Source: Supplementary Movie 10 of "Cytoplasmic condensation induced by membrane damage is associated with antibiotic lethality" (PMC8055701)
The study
The authors use single-cell imaging, biophysical measurements and bulk survival assays to ask what physically happens to Escherichia coli treated with bactericidal antibiotics, including the aminoglycoside kanamycin, which acts on the 30S ribosomal subunit.

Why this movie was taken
It is one of a set of osmotic downshift experiments, alongside untreated and ciprofloxacin-treated cells. E. coli W3110 were grown in LB with 250 mM sorbitol, loaded into a microfluidic chamber and treated with kanamycin at 10x MIC for about 4 h in the same medium. The flow was then switched to LB with kanamycin but no sorbitol, a 250 mM hypoosmotic downshift intended to raise turgor. The movie covers the time immediately after the switch. Single panel, phase contrast, no fluorescent marker; bacteria appear dark on grey. Stated interval 1 s per frame; the file seems to repeat images (about 460 distinct of 1840 frames). No clock or scale bar is visible in the frames supplied.

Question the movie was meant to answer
How do kanamycin-treated cells respond to a sudden drop in external osmolarity, if at all, in shape, size and phase-contrast appearance, and how soon?

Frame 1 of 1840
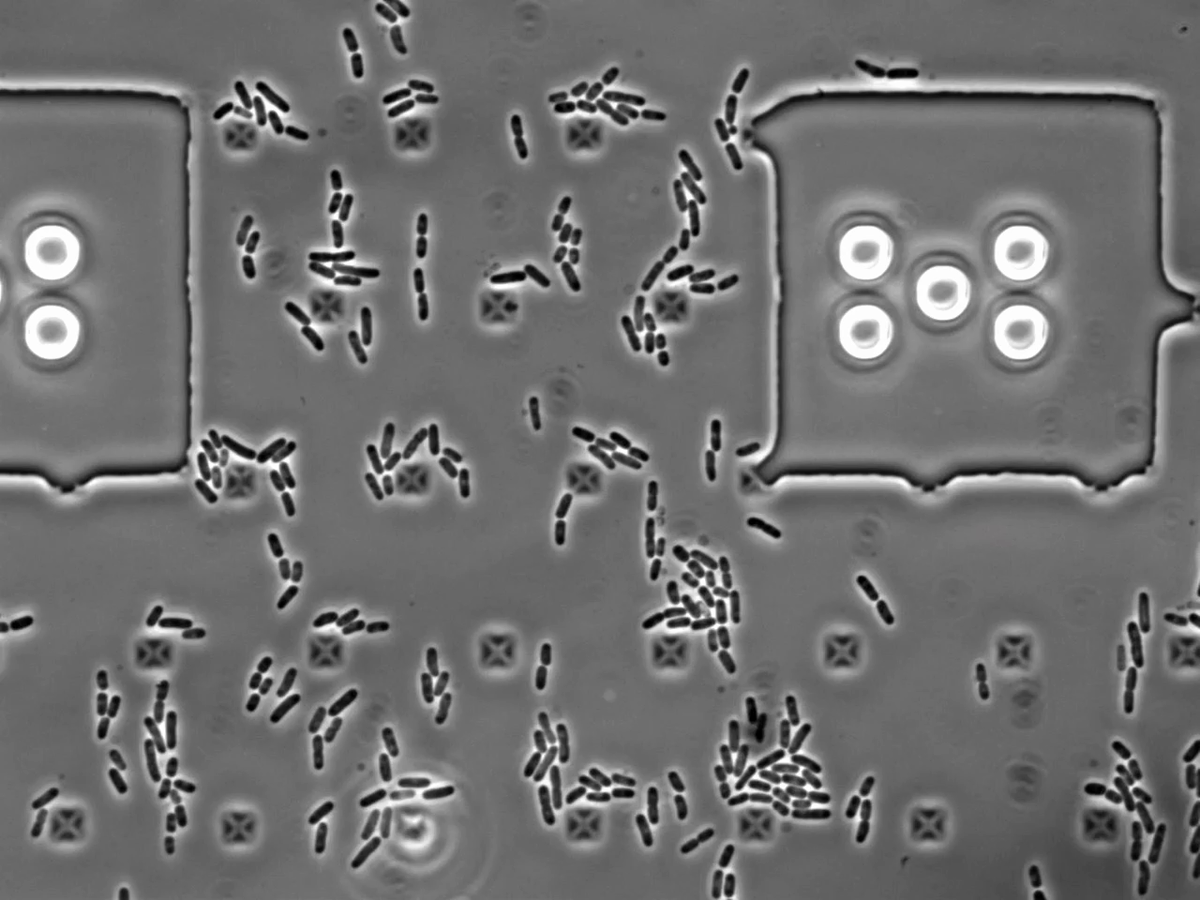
These are *E. coli*, rods whose peptidoglycan wall holds in a cytoplasm more concentrated than the medium. Water drawn in by that difference normally generates turgor, which presses the inner membrane outward and stretches the wall. In healthy cells, a sudden drop in external osmolarity brings water in within about a second. The envelope swells, and mechanosensitive channels such as MscL and MscS vent solutes before the pressure becomes dangerous.

Kanamycin binds the 30S subunit and causes mistranslation, and faulty membrane proteins are thought to make the envelope leaky. Removing 250 mM sorbitol therefore tests whether treated cells still hold a membrane that behaves osmotically, and whether their wall can bear the extra load. Phase darkness reports roughly how concentrated the cell contents are.

After about 4 h of drug, nearly all the cells are still short, dark, straight-sided rods, so most have kept dense contents and an intact wall shape. Many sit in pairs or small clusters, probably descendants of cells that divided after loading. Some have a paler middle between darker ends, suggesting uneven cytoplasm, perhaps the nucleoid region. A rare pale rod beside a dark chain has probably lost contents already. I see no bulging or bursting, but this single frame cannot show whether swelling has begun.

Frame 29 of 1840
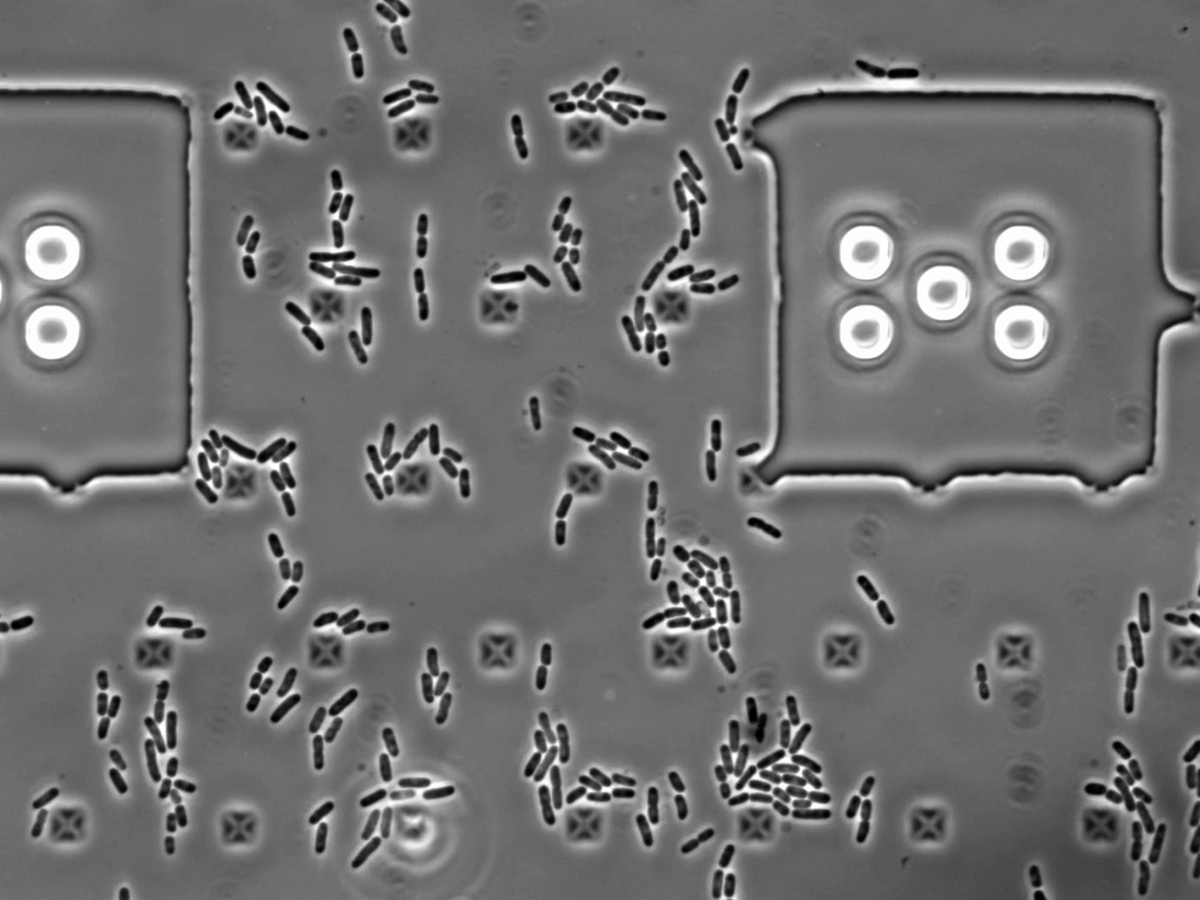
The treated cells have not visibly responded yet. Every rod I can follow keeps its length, width, phase darkness and place among its neighbours. None bulges, fades or bursts, and the pale rod beside the dark chain is no paler. With images repeated, this interval may represent only about 7 s of real time, or up to 28 s if each frame counts as a second.

Because water crosses the envelope within about a second, the simplest explanation is probably that the sorbitol-free medium has not yet reached these cells. If it has, then either the swelling is too small to see at this magnification, since a stiff wall stretches by only a few percent, or the cells have vented solutes or are too leaky to sorbitol to build much extra turgor. The frames cannot separate these possibilities. They do show that the envelopes and dense contents are stable at this point, with no cell already lysing.

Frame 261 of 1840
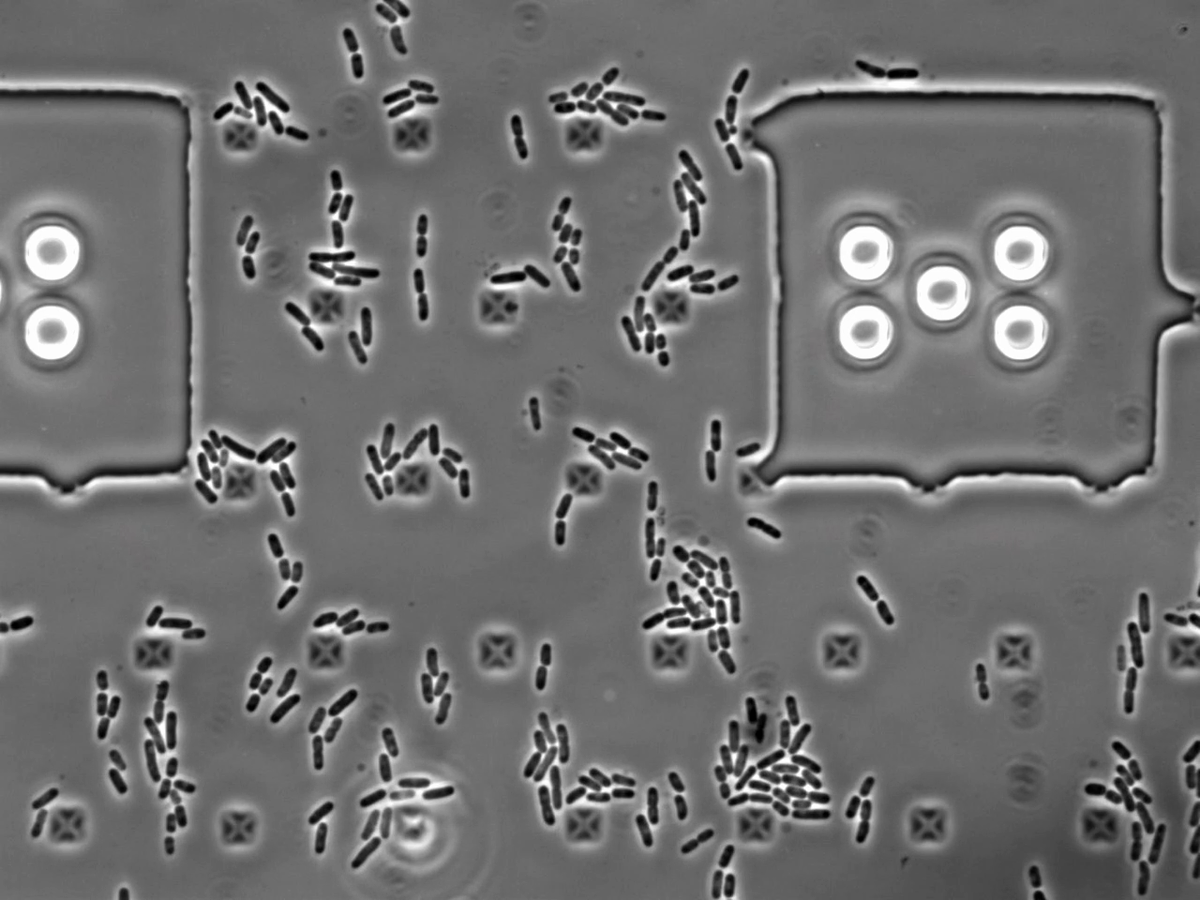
The kanamycin-treated cells do not swell. Isolated rods, pairs and clusters keep their outlines, with no bulge, sudden fading or burst, and average length stays within 1% of the start. The pale rod beside the dark chain also keeps its wall shape.

In the companion movie of untreated cells given the same downshift, the rods lengthen by about 3% within the first 30 or so frames. A stretch of that size would show here, so these cells either gain little extra turgor or finished responding before recording began. Delayed medium exchange remains possible, because nothing marks when the sorbitol left. A membrane leaky enough to let sorbitol equilibrate beforehand would blunt the shock.

About 58 s have passed if distinct images are 1 s apart, or nearly 4 min if every frame of the file is. The longer reading is likelier: only that way of counting gives the untreated cells a believable doubling time of 20 to 27 min. Either is far longer than water needs to enter.

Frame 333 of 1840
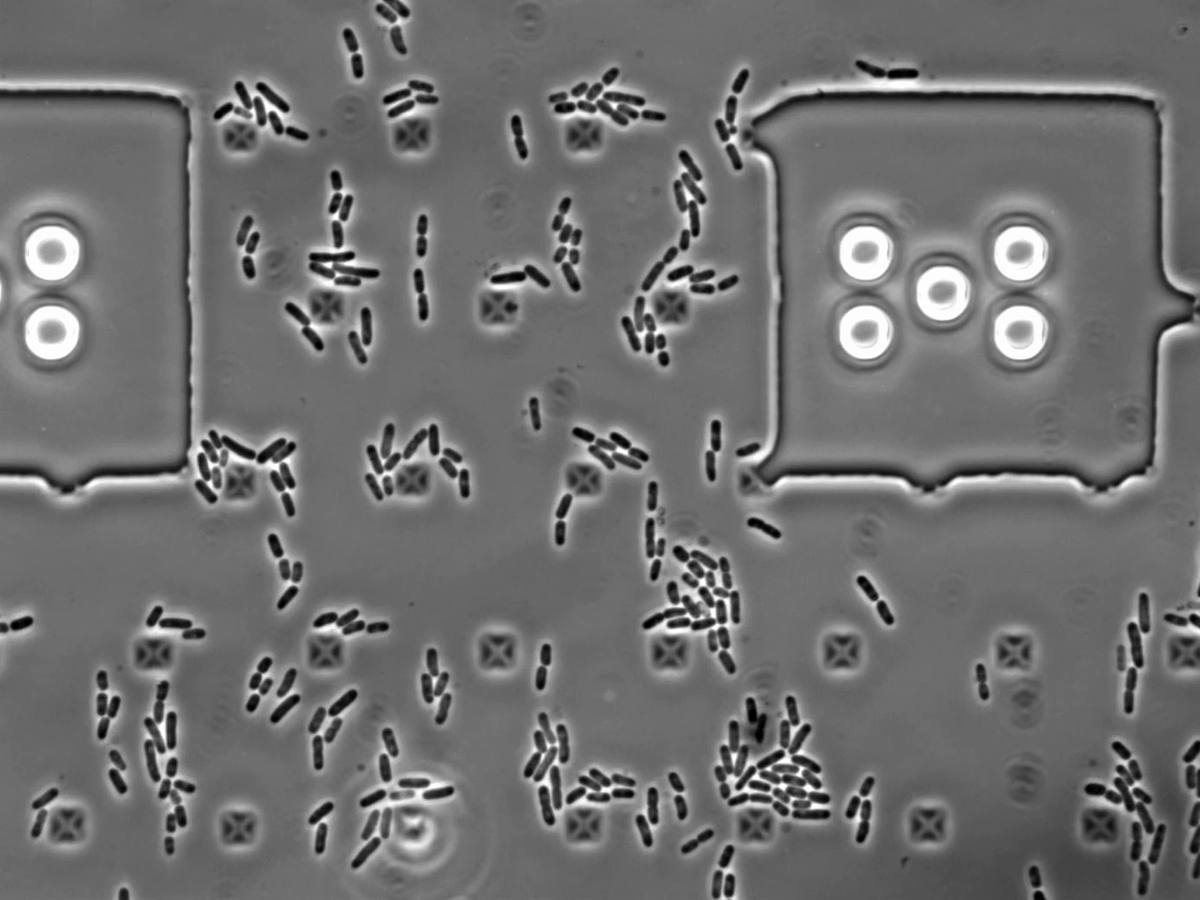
The kanamycin-treated cells again show no swelling or lysis, over 18 s or up to about 72 s depending on how the stated interval is counted. Isolated rods, pairs and packed clusters keep their outlines, and the pale rod beside the dark chain is no paler. No cell bulges, sheds a bleb or suddenly fades. Average phase darkness is about 1% below the start, too little to read as loss of contents on its own.

This adds a little weight against failure of the wall. If the downshift had arrived and were tearing weakened envelopes, I would expect at least a few of these many cells to empty at different times. None does, so the peptidoglycan is probably carrying whatever turgor is present. That turgor could be low because solutes have been vented or because the membrane was already leaky. The frames still do not show when the sorbitol was removed, so late arrival of the shock cannot be ruled out.

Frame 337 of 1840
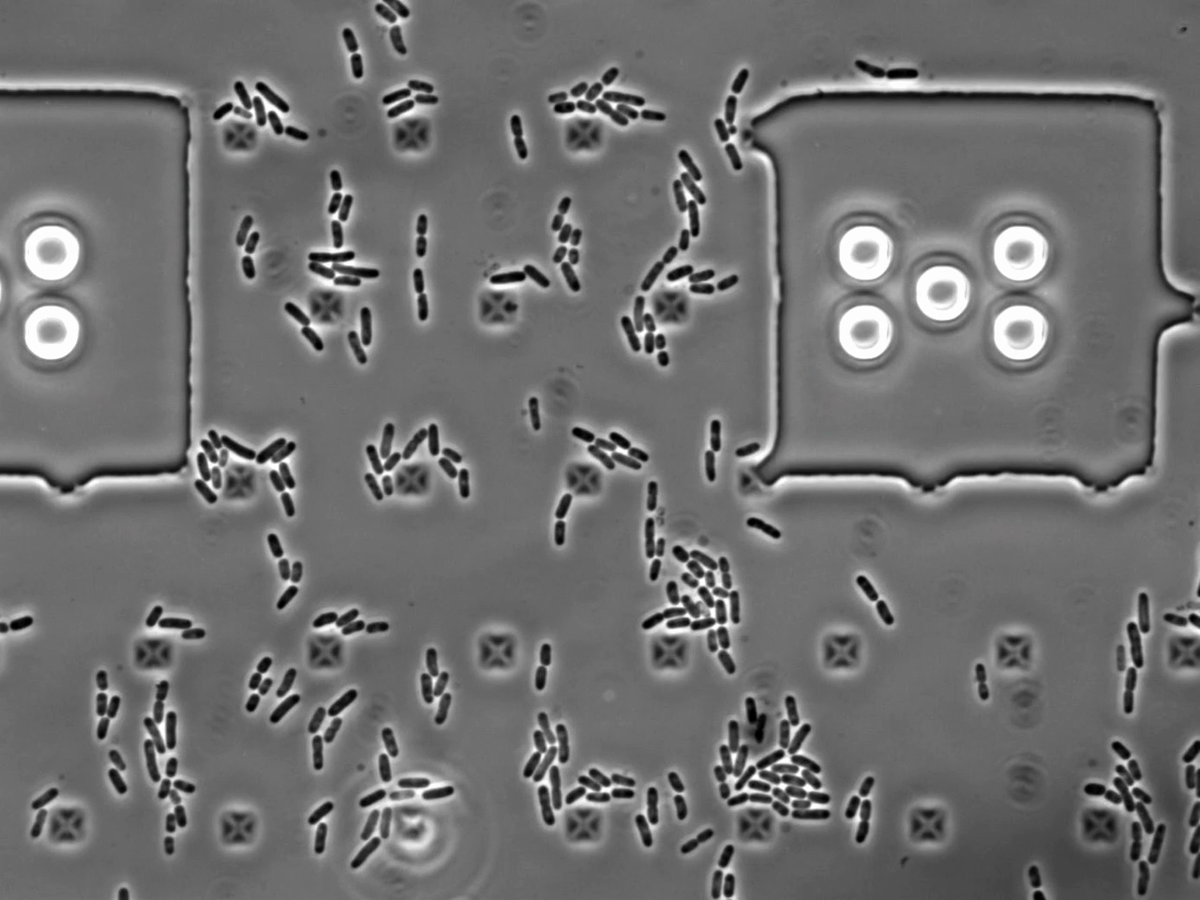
The kanamycin-treated cells show no response over this step of one to four seconds. Isolated rods, pairs and packed clusters keep their outlines and phase darkness, and none bulges, blebs or bursts.

A second or so is roughly the time water needs to cross the envelope, so a strong shock arriving now should have begun to swell the cells together, but no shared change appears. Phase darkness reports cell density relative to the medium, not density alone. Replacing sorbitol medium with plain LB lowers the medium's refractive index and should darken the cells slightly, while water entry or solute loss would make them paler. These effects could partly cancel, so steady darkness rules out gross loss of contents but not a small dilution. Nor does it show whether the sorbitol has already gone.

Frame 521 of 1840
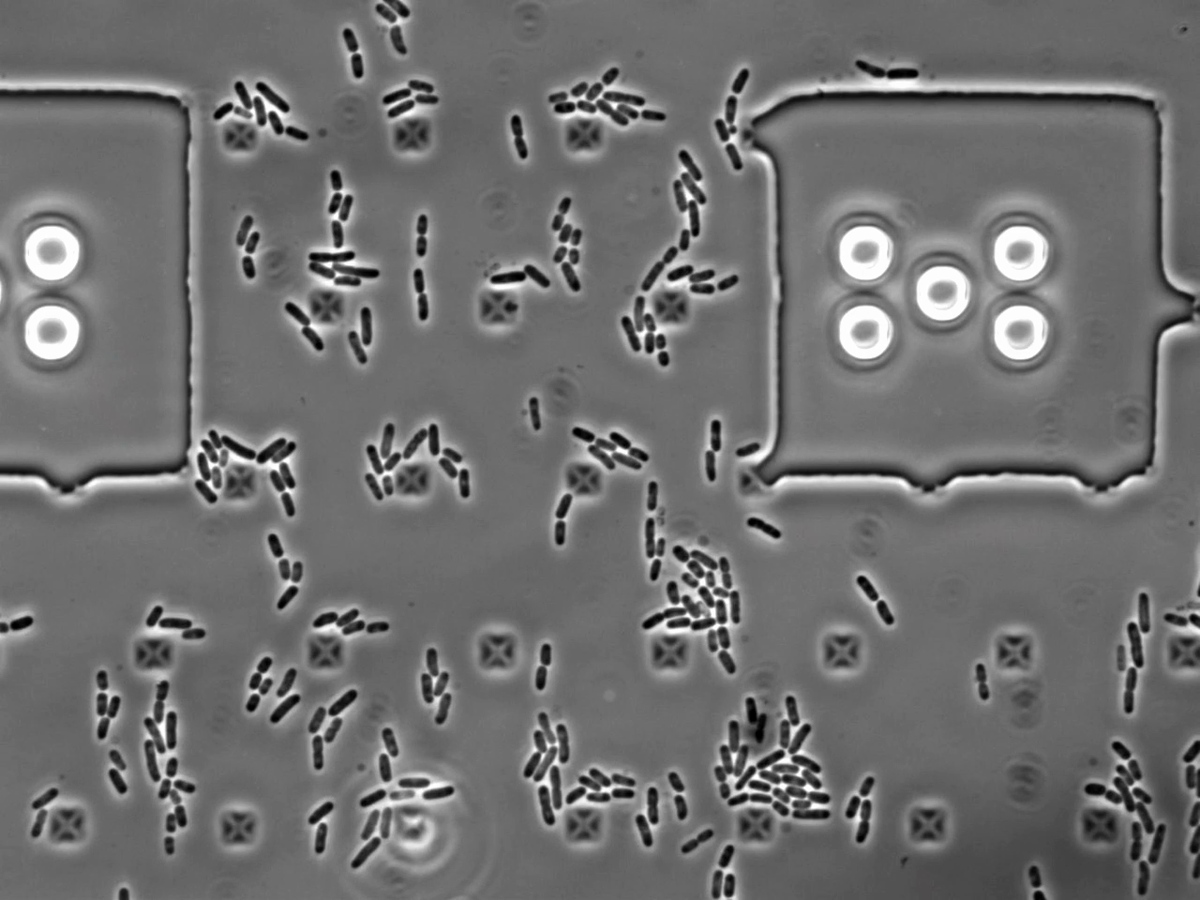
The kanamycin-treated cells do not swell or grow over this stretch, 46 s or up to about 3 min. Isolated rods, pairs and packed clusters keep their outlines and spacing, the pale rod beside the dark chain neither fades nor collapses, and no cell bulges, blebs or bursts.

Most cells have, however, become very slightly paler since the start. The average loss of phase darkness is only about 1%, but the most affected rods have lost 5 to 6% while others have lost none. A spread like that suggests that individual cells are slowly losing or diluting their contents rather than responding together to one shock.

Average cell length is about 1% below its starting value. Untreated cells in the companion movie lengthen by well over 10% across the same number of frames, so growth has stopped here, as expected if kanamycin is blocking useful protein synthesis. The long quiet period also makes late arrival of the new medium less convincing, though nothing marks it.

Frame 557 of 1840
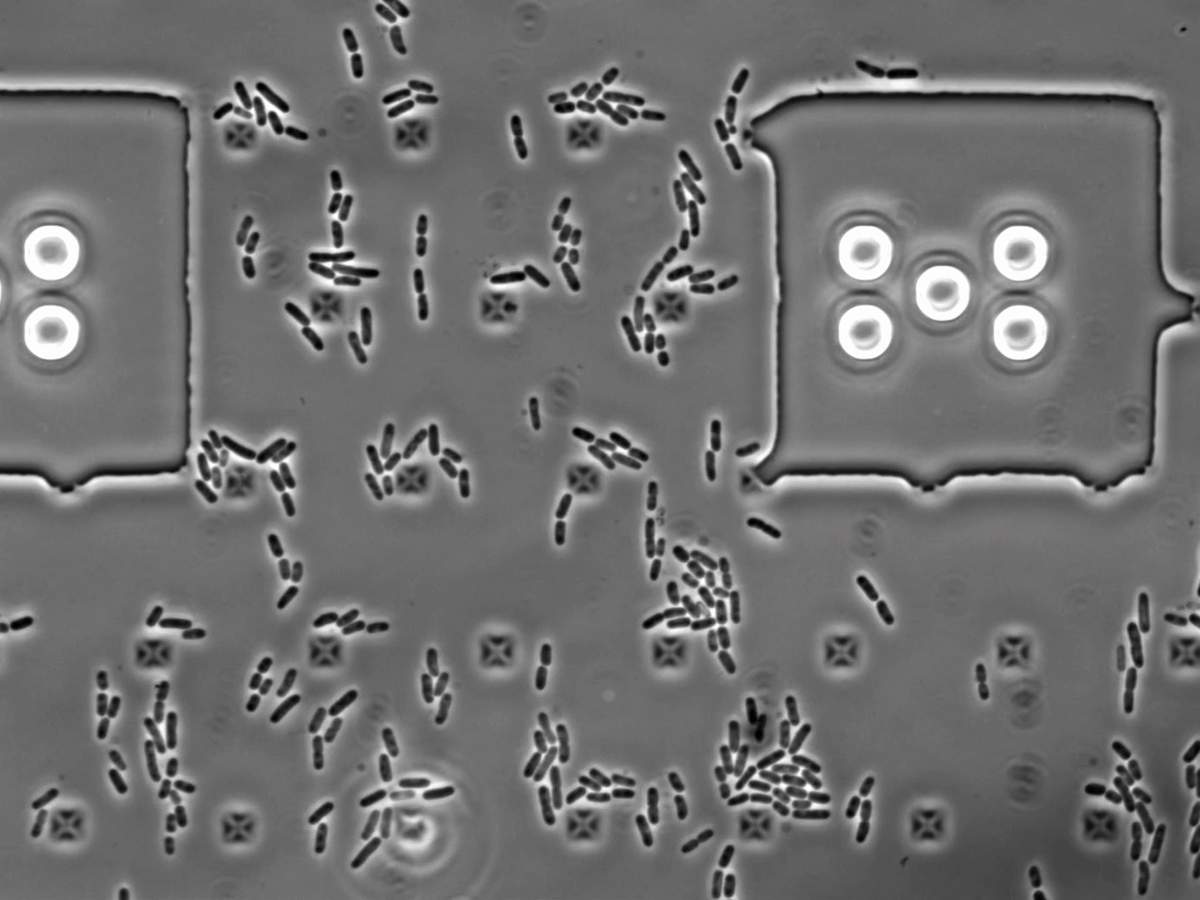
The kanamycin-treated cells appear to turn paler and slightly thinner together early in this interval, by about 7% in darkness and 1 to 2% in size. The chamber's fixed structures blur and change their edges at the same moment, so this is mainly a focus disturbance and not a sudden osmotic response. A true inflow of water would widen or lengthen the cells while diluting them, and neither happens.

No cell bulges, blebs or bursts over these 9 s, or up to about 36 s. The isolated pairs behave like the packed clusters, so neighbours shielding one another from the new medium is an unlikely reason for the missing swelling.

In healthy E. coli, swelling after a downshift is followed by volume recovery over roughly 30 s to 1 min [PMC8372035], as solutes leave through mechanosensitive channels. These cells show no swelling to recover from. That fits a shock that was small for them, perhaps because leaky membranes had already let sorbitol in, or one absorbed before recording.

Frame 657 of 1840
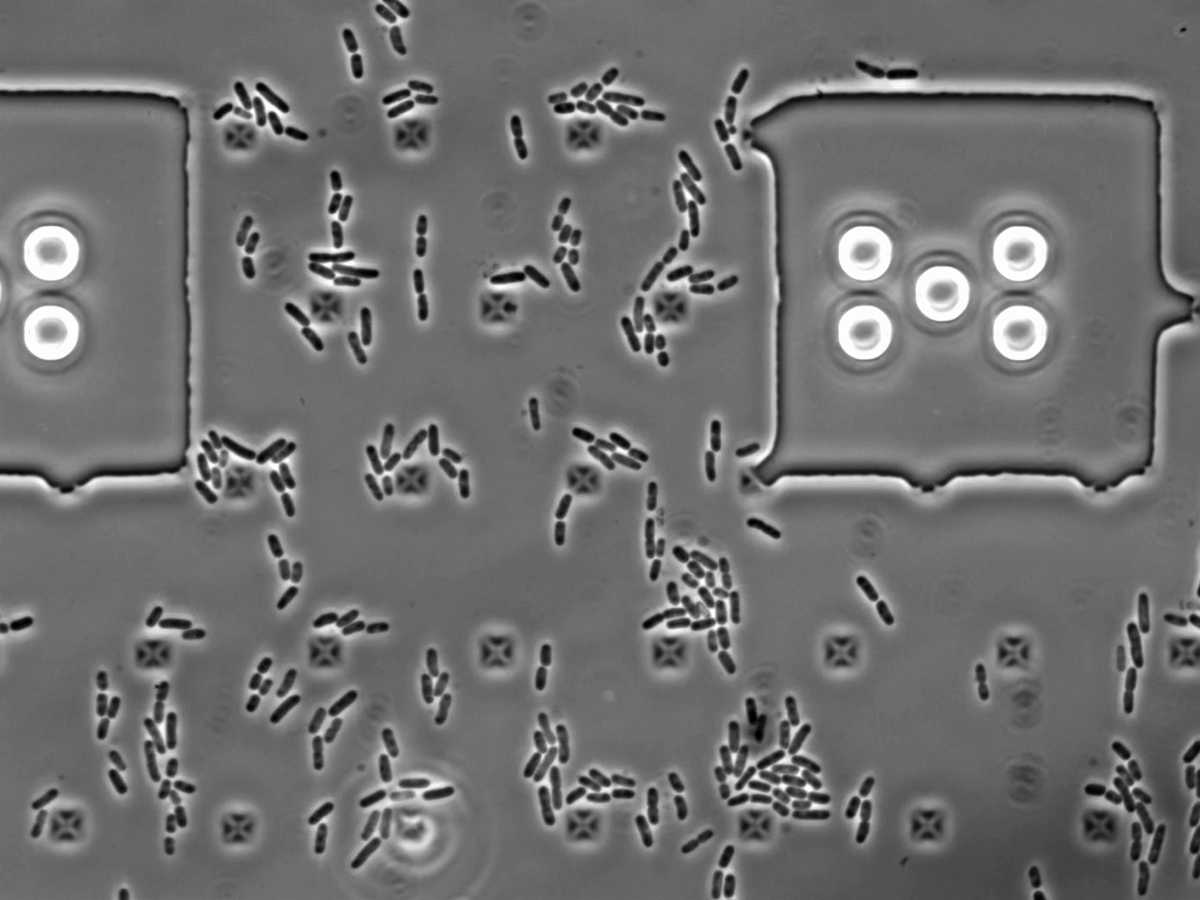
The kanamycin-treated cells keep a steady volume and steady phase darkness through this interval, 25 s or up to about 100 s. Rods stay straight-sided, the pale rod beside the dark chain persists, and no cell bulges, blebs or bursts.

The end-to-end chains sharpen the test, because small elongations of touching cells add up along a file. If every cell lengthened by 5%, a four-cell chain would gain about a fifth of a cell length unless gaps absorbed it. The isolated four-cell file instead keeps its extent to within a fraction of a percent, so shared lengthening is excluded during this interval.

A granule that was lying beside a cell near the edge of the view swings round within this interval and then stays put. It is probably loosely tethered debris or envelope material, and its movement does not coincide with any change in the neighbouring cells.

The cells are probably at a steady volume because the shock has been absorbed or was blunted by leaky membranes.

